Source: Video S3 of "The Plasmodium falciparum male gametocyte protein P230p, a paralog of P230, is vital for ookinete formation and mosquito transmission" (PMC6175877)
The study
The authors disrupted the gene for P230p, a protein made only in male gametocytes and gametes, in the human malaria parasite Plasmodium falciparum (NF54). They compared the mutants with wild type in gamete formation and mosquito stages.

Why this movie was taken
It is one of a set (Videos S1-S6) of live light microscopy of cultured stage V gametocytes activated with fetal calf serum at room temperature, which makes males release motile gametes (exflagellation). The preparations also contain many human red blood cells; the paper says preparations were examined about 10-20 min after activation. The caption gives no genotype: this may be wild type or a P230p mutant (the mutant lines also carry a GFP cassette). Single panel, transmitted light, no fluorescent marker shown; the colours are not reporters. '10x' is visible in the field. No clock or scale bar is visible in the two frames supplied; the frame interval is not stated.

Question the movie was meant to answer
Is exflagellation visible in this preparation, and how, if at all, do the parasites and surrounding red blood cells interact?

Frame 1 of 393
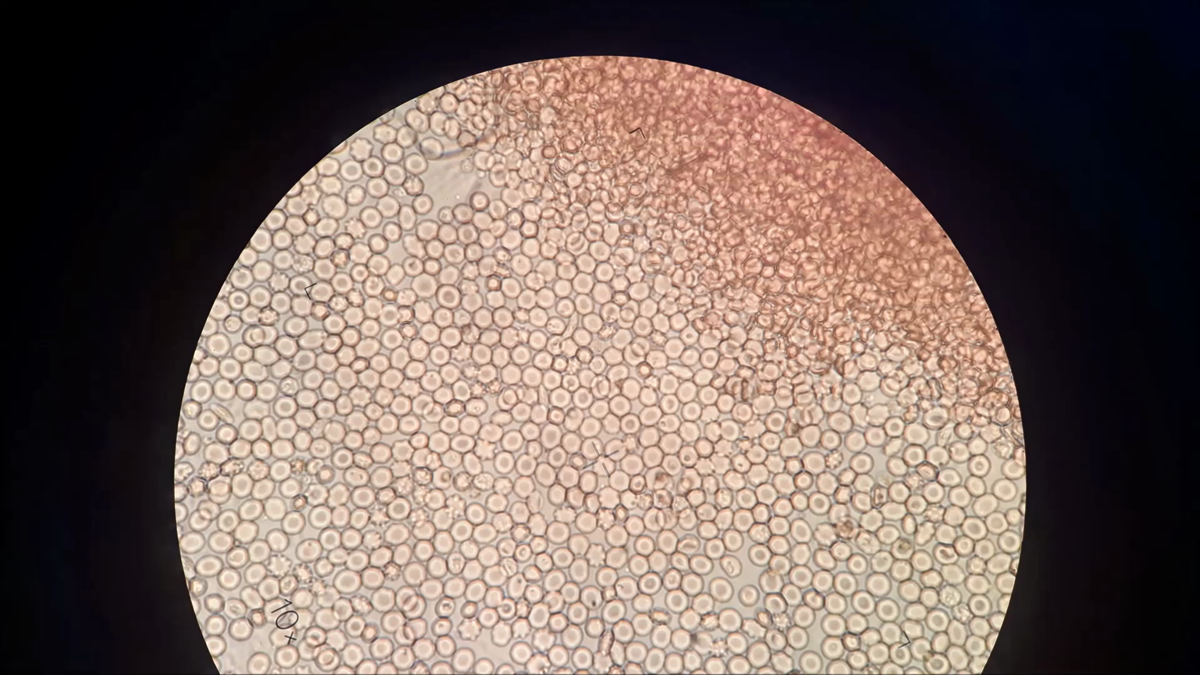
The preparation combines activated stage V gametocytes of *P. falciparum* with a large excess of human red blood cells. A mature gametocyte waits inside its red cell until conditions resembling a mosquito midgut, chiefly cooling together with a rise in pH or xanthurenic acid, trigger gamete formation. From other work, the male then rounds up, replicates its genome three times, assembles up to eight axonemes within about 15-20 minutes and releases whip-like microgametes [PMC8853644]. These can stick to nearby red cells and gather them into an "exflagellation centre". P230p is a male-specific member of the 6-cysteine protein family, so its loss might affect fertility or these contacts; without a stated genotype, this movie alone cannot test that.

Here most red cells are smooth, pale-centred discs packed in a monolayer, grading into a dense, hemoglobin-rich pile. Scattered spiky cells are echinocytes, a common response to culture or slide conditions. The best parasite candidates are about ten compact, dark, granular bodies, each about half a red cell wide, lying singly over discs or in the gaps between them. One sits in a compact clump of red cells in the monolayer. A slender cell could be a gametocyte or a red cell on edge. No rosette and no free microgamete is resolved, and only movement could show whether these bodies are active males.

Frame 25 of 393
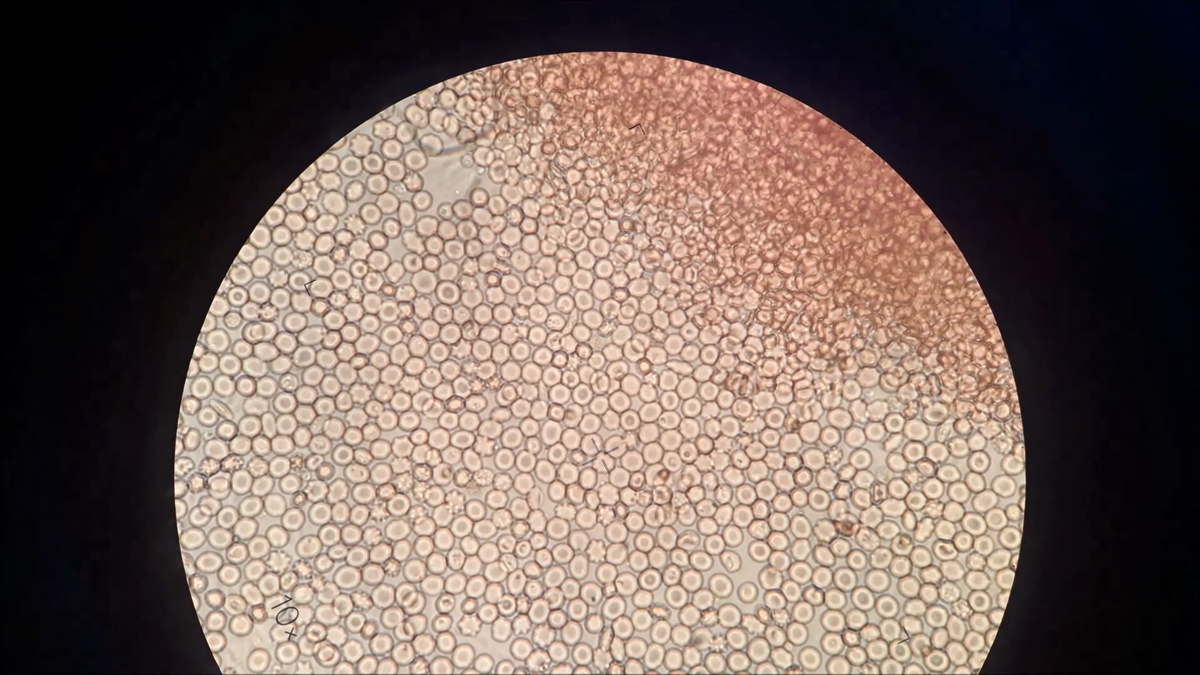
Small dark bodies are moving among a sheet of red cells that stays still, so this preparation probably contains active males. Just below the pile, one body climbs over an oval red cell, slips into the gap beside it and starts back within these 25 frames. Another shifts by about a third of a red cell inside the compact clump in the monolayer, and several more jostle in place over single discs. The discs they touch do not follow, and the displacement shared with the edge of the eyepiece field is camera movement.

A rounded male, or what remains of it as gametes leave, would carry hemozoin and look dark and granular, and gametes too thin to resolve here could push it about. Debris jittering in the fluid is the alternative, but a pale vesicle of similar size beside a clear space wanders much less. At the pile's margin a few stacked red cells also shift and start to close a pale gap, so some red cells there may be pulled directly.

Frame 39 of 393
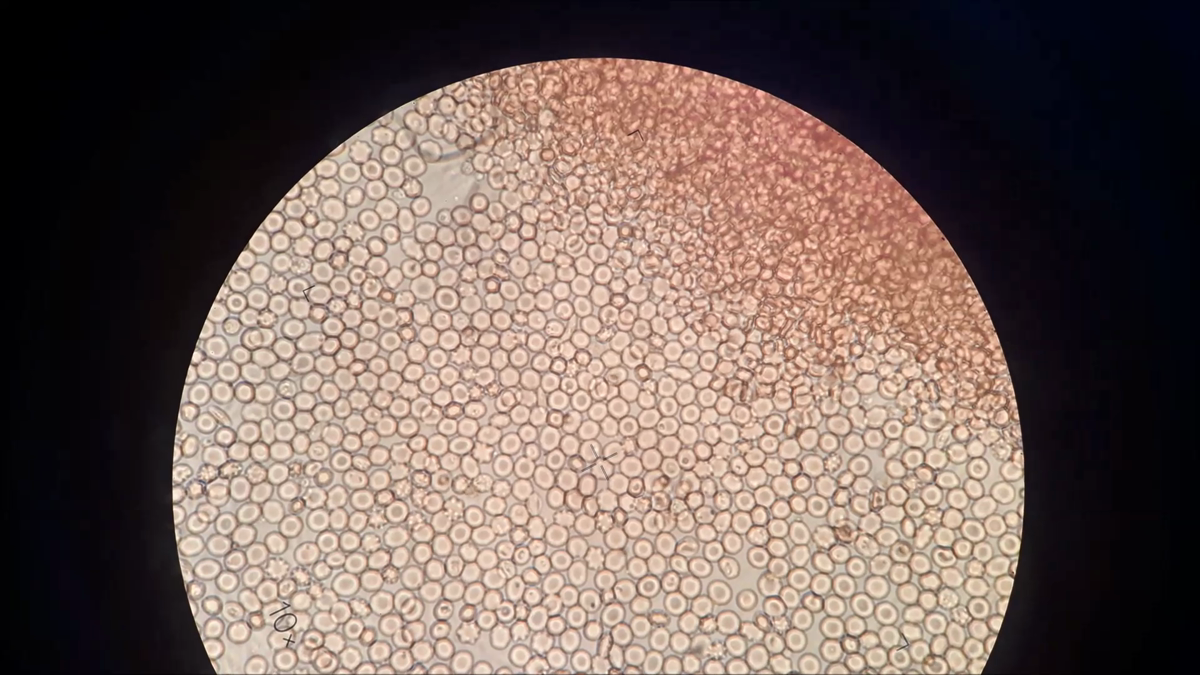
The dark bodies keep moving while the red cells beneath them stay put, which strengthens the reading that they are active males. The body below the pile slides along the side of its oval red cell, another reaches the rim of its disc, and the one in the compact clump travels back from the clump's dark side toward its centre, nearly half a red cell. The clump's changing outline therefore comes from something moving inside it.

Discs and echinocytes otherwise keep their neighbours, so the bodies pass over red cells without holding them. In other work, exflagellating males that form no centre often float on or above the red-cell layer [PMC2851734], which resembles this. At the pile's margin the dark, stacked cells continue to turn and the pale gap beside them narrows further. Crowded cells there may be caught by gametes, although no gamete is resolved.

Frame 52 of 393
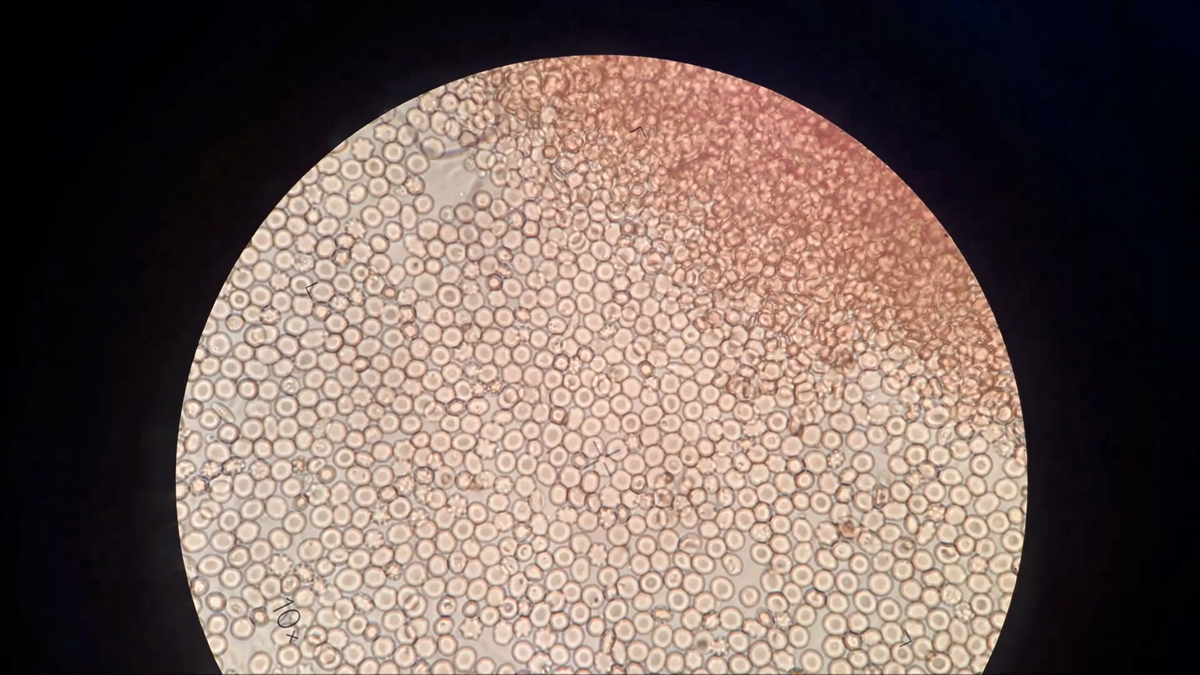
Several dark bodies change place again, so the motion is sustained. One leaves the face of its disc and wedges against the rim where two cells meet, and the body below the pile works lower along its oval red cell. The body in the compact clump stays nearly where it was and jostles. The surrounding discs neither rock nor collect around any of them, so if these are males, their gametes are not binding the sheet.

The pile's margin is the exception. One dense group of red cells has now turned enough to fill the pale gap it bordered, and a nearby cell that stood on edge is broadening as it tilts. Stacked cells turn more easily than packed discs, so gametes attached there, or a body pushing beneath them, could do this; passive settling of loose cells could contribute.

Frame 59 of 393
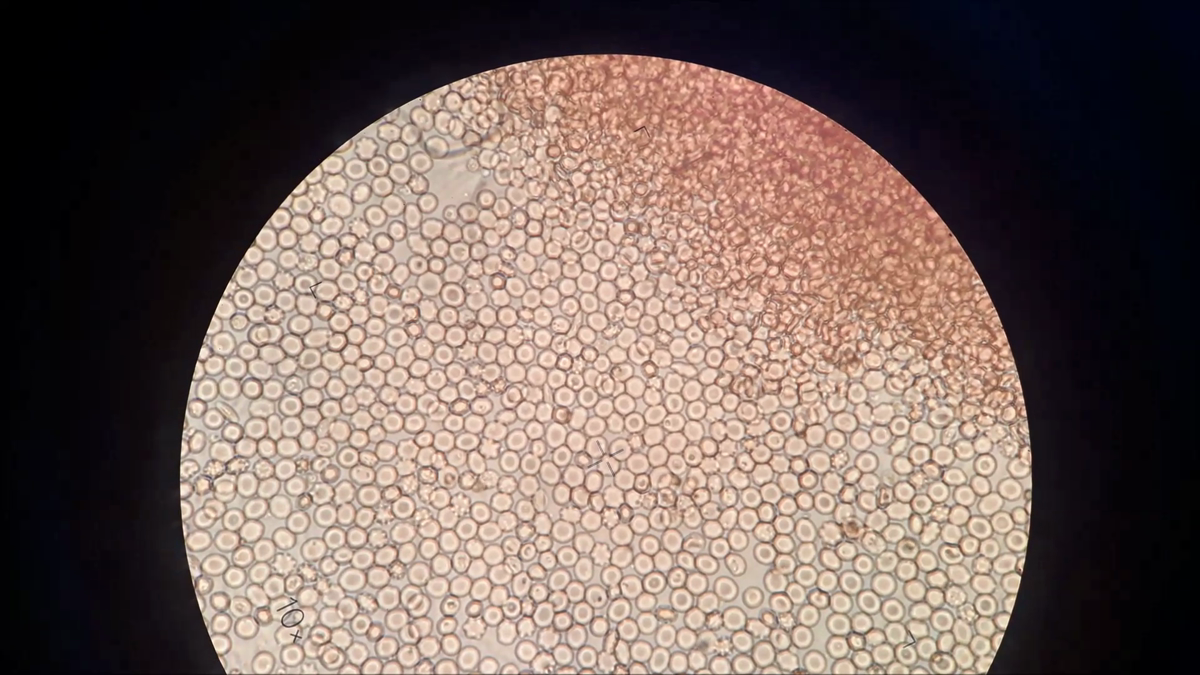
The dark bodies go on jostling over these few frames, while the red-cell sheet around them stays quiet. The body in the looser group of irregular cells near the middle of the monolayer shifts by about a quarter of a red cell, and the others make smaller moves in place. No disc travels with them.

The slender cell keeps its elongated shape. In other work, activated *P. falciparum* gametocytes round up early, before males release gametes [PMC8853644]. If this cell is a gametocyte, it has probably not responded to the serum, as part of a culture often fails to do. It could equally be a red cell on edge, so it says little about the other parasites or about P230p.

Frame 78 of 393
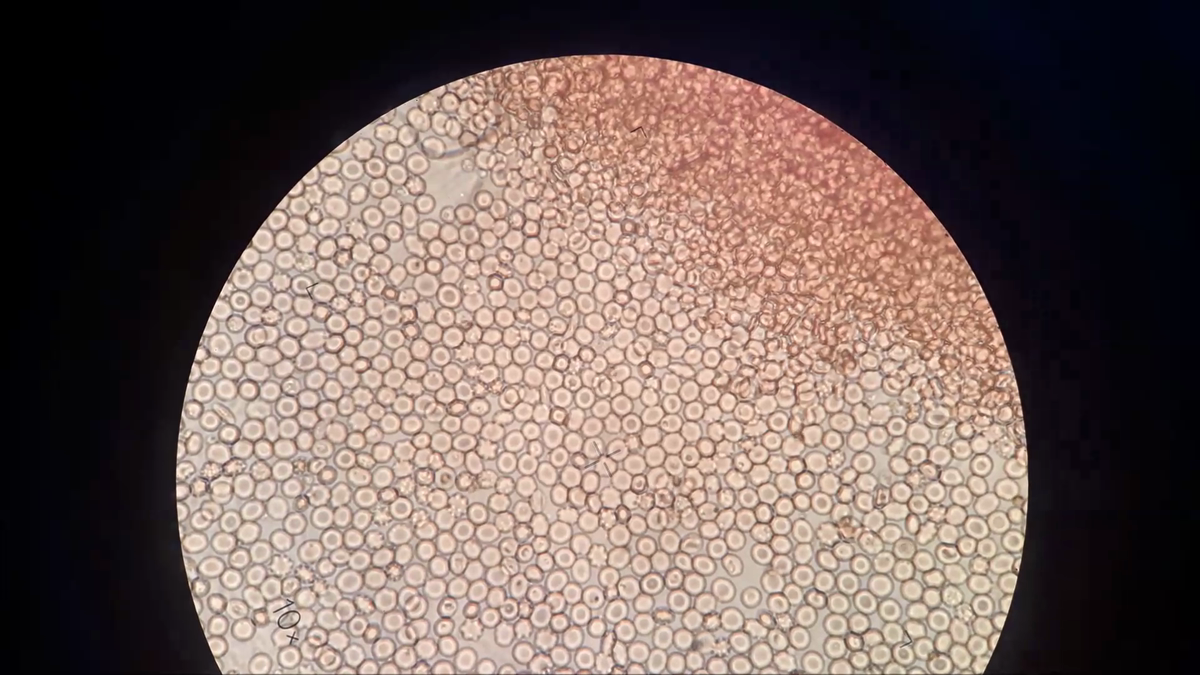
The dark bodies keep roaming over resting red cells, and one now moves inward from the edge of the visible field, nearly half a red cell, into the space beside a disc. In the compact clump the body shifts toward the adjoining disc, which is why the clump looks less uniformly dark and shows more of its parts. The sharpness of the whole field does not change, so focus does not explain this.

At the pile's margin, the cell that stood on edge has tilted until it and its partner show overlapping oval faces. That is a real turn of stacked red cells, confined to one or two of them. Discs and echinocytes elsewhere hold their places, so the activity amounts to many small, separate disturbances without any gathering of red cells.

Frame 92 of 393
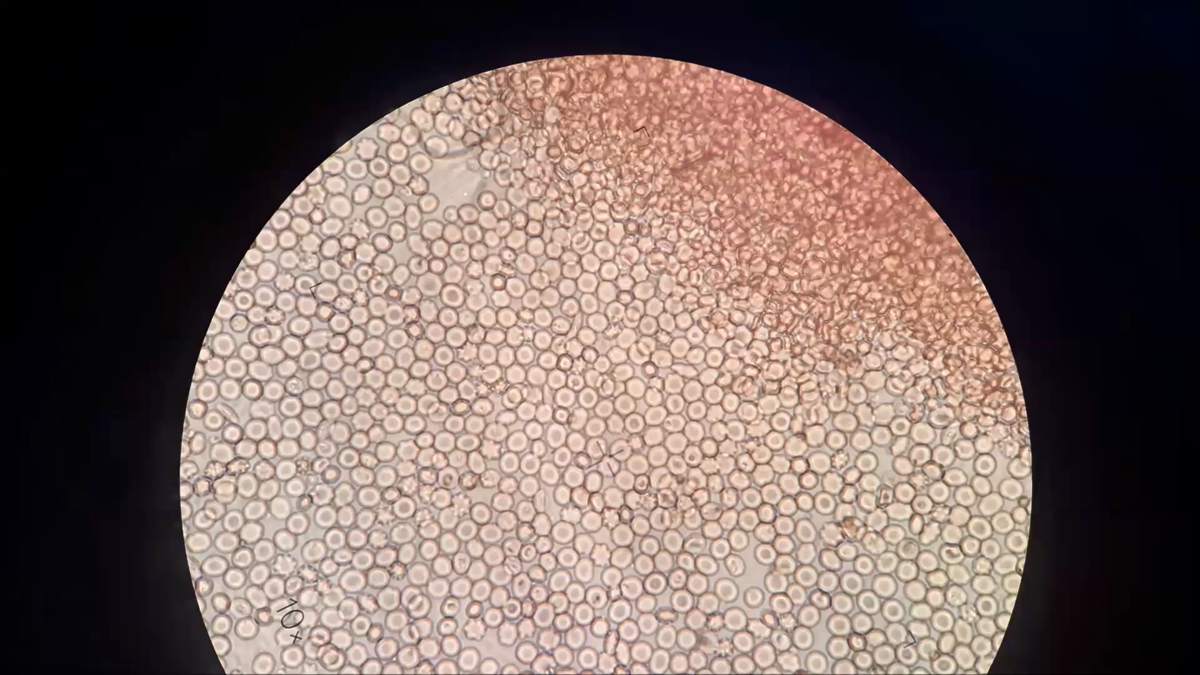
The bodies mostly jostle in place over this interval, and the red cells beneath them again stay still. The one below the pile keeps trembling in the gap under its oval cell without net travel, and a body lying out of focus, apparently above the sheet, drifts by a fifth of a red cell. Repeated short pushes that cancel out could come from several gametes beating in different directions around one male body, although the gametes themselves are not resolved.

The compact clump changes because its body continues to shift between the clump and the neighbouring disc, while the cells around it hold their outlines. At the pile's margin the two tilted red cells remain largely face-on. No red cell joins the clump or any other moving body.

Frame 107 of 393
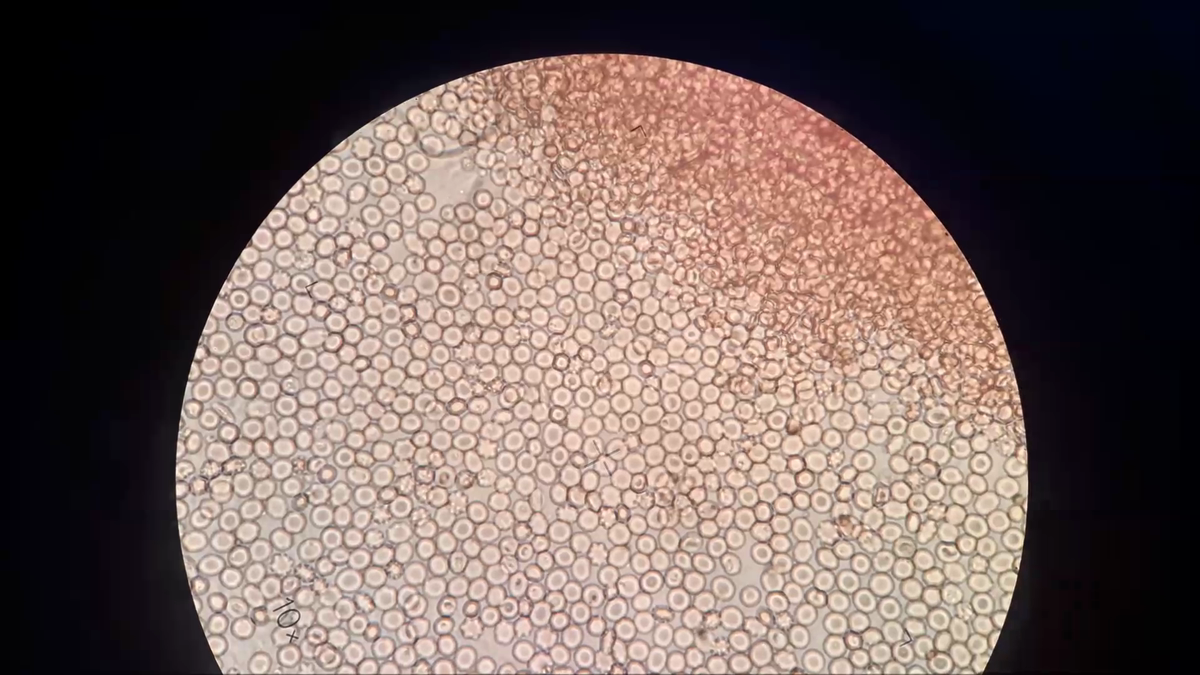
The dark bodies remain active, with one clear move: the body below the pile goes from the gap under its oval red cell up onto the cell's face, about a third of a red cell. The blurred one rises between two discs, and another shifts along the rim of its disc. Because they cross over red cells in this way, these bodies lie on top of or between the cells; they are not inclusions inside them.

The looser group of dark, irregular cells nearer the middle of the monolayer also contains one such body, which jostles among them. Its activity makes that group look rearranged, although the cells themselves stay. In the monolayer near the slender cell, discs and echinocytes keep their neighbours and the slender cell stays elongated. The males, if that is what they are, still gather no red cells.

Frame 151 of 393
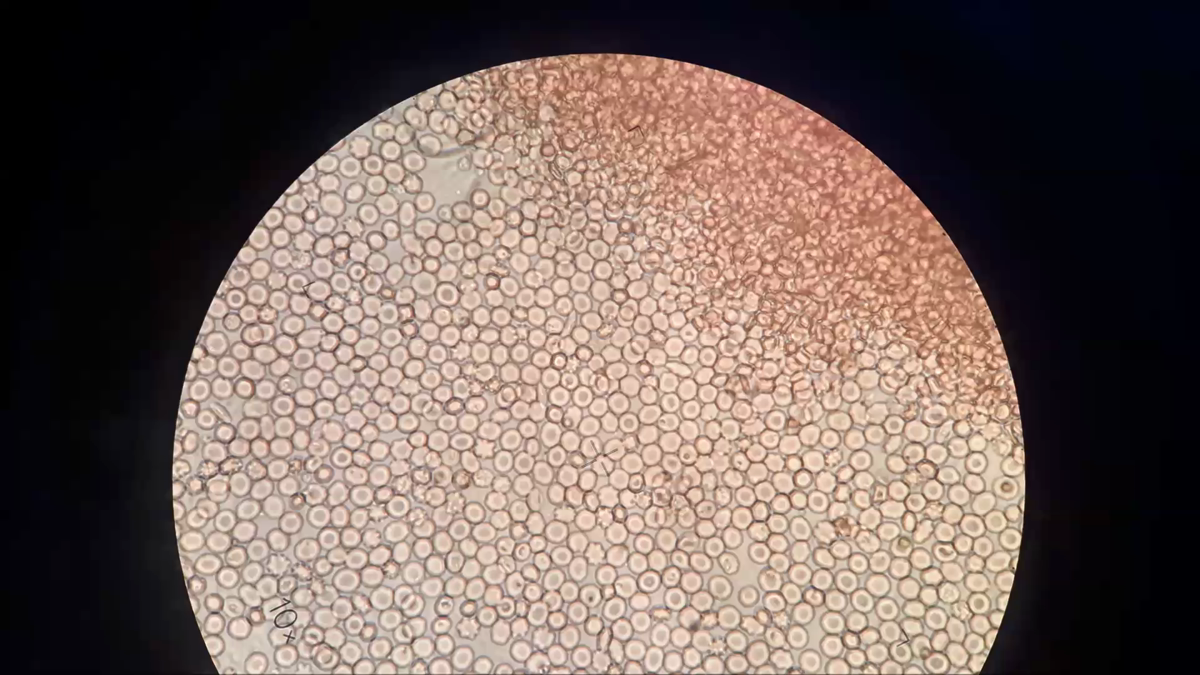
Over this longer interval several bodies make moves of a third to two-thirds of a red cell, while the sheet beneath them holds. One travels from the space near the field's edge onto the middle of a disc, where it shows as a compact, dark ring-like body. The blurred one passes between two discs to the next, and another drops from its disc into the gap between neighbours. Wandering of this kind across stationary cells is what males driven by unattached gametes could do; drifting debris remains possible because no clock or gamete is visible.

At the pile's margin the stack that had tilted face-on turns back toward its edge, with a small dark body now beside its foot. The dense group farther along has opened out, leaving a dark body lying against one disc. The red cells there have turned and resettled without forming a rosette, and the slender cell is unchanged.

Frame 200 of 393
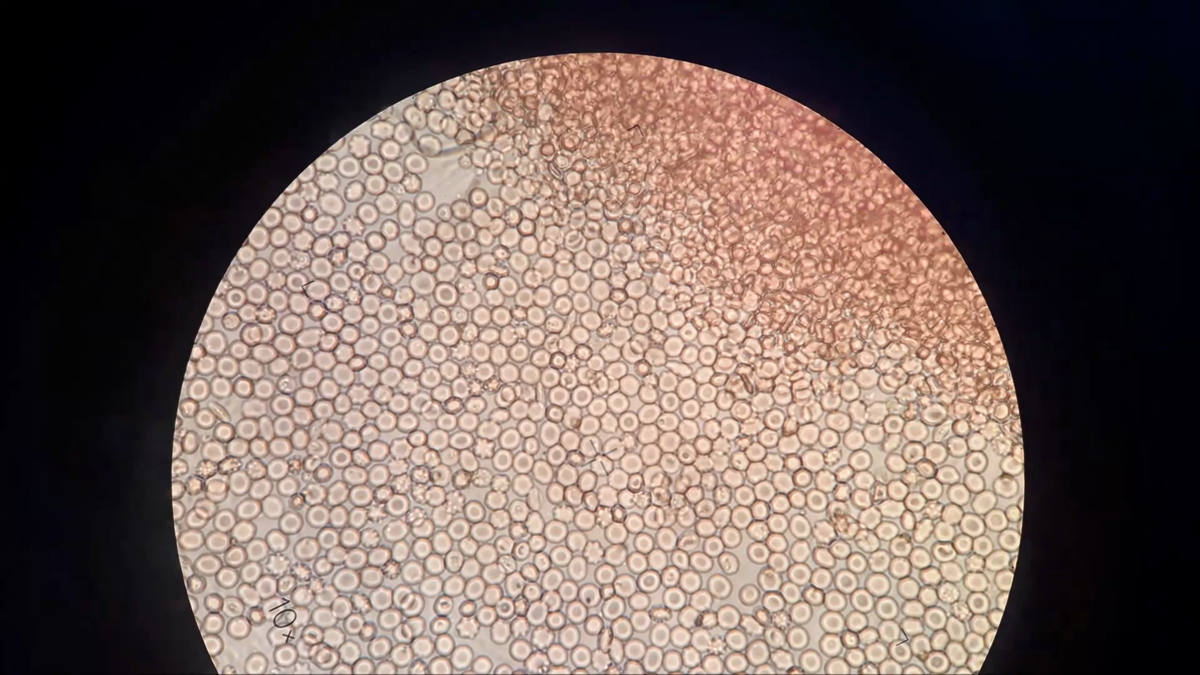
The dark bodies continue to cross the sheet. The one below the pile moves about half a red cell, another crosses a gap to the next disc, and a third leaves the middle of its disc toward a neighbouring spiky cell. The formerly blurred body comes into focus, lodged between a disc and an echinocyte, so it has probably dropped from above the layer. In the compact clump the body is now at the rim facing the next disc.

At the pile's margin, a red cell standing on edge swings from upright to a sharp slant beside the small dark body. Gametes from that body tugging on a loosely stacked cell would explain the turn, although a loose cell could also tip passively. The flat discs do not move and the pile's edge does not advance, so the bodies interact with red cells mainly by pushing past them.

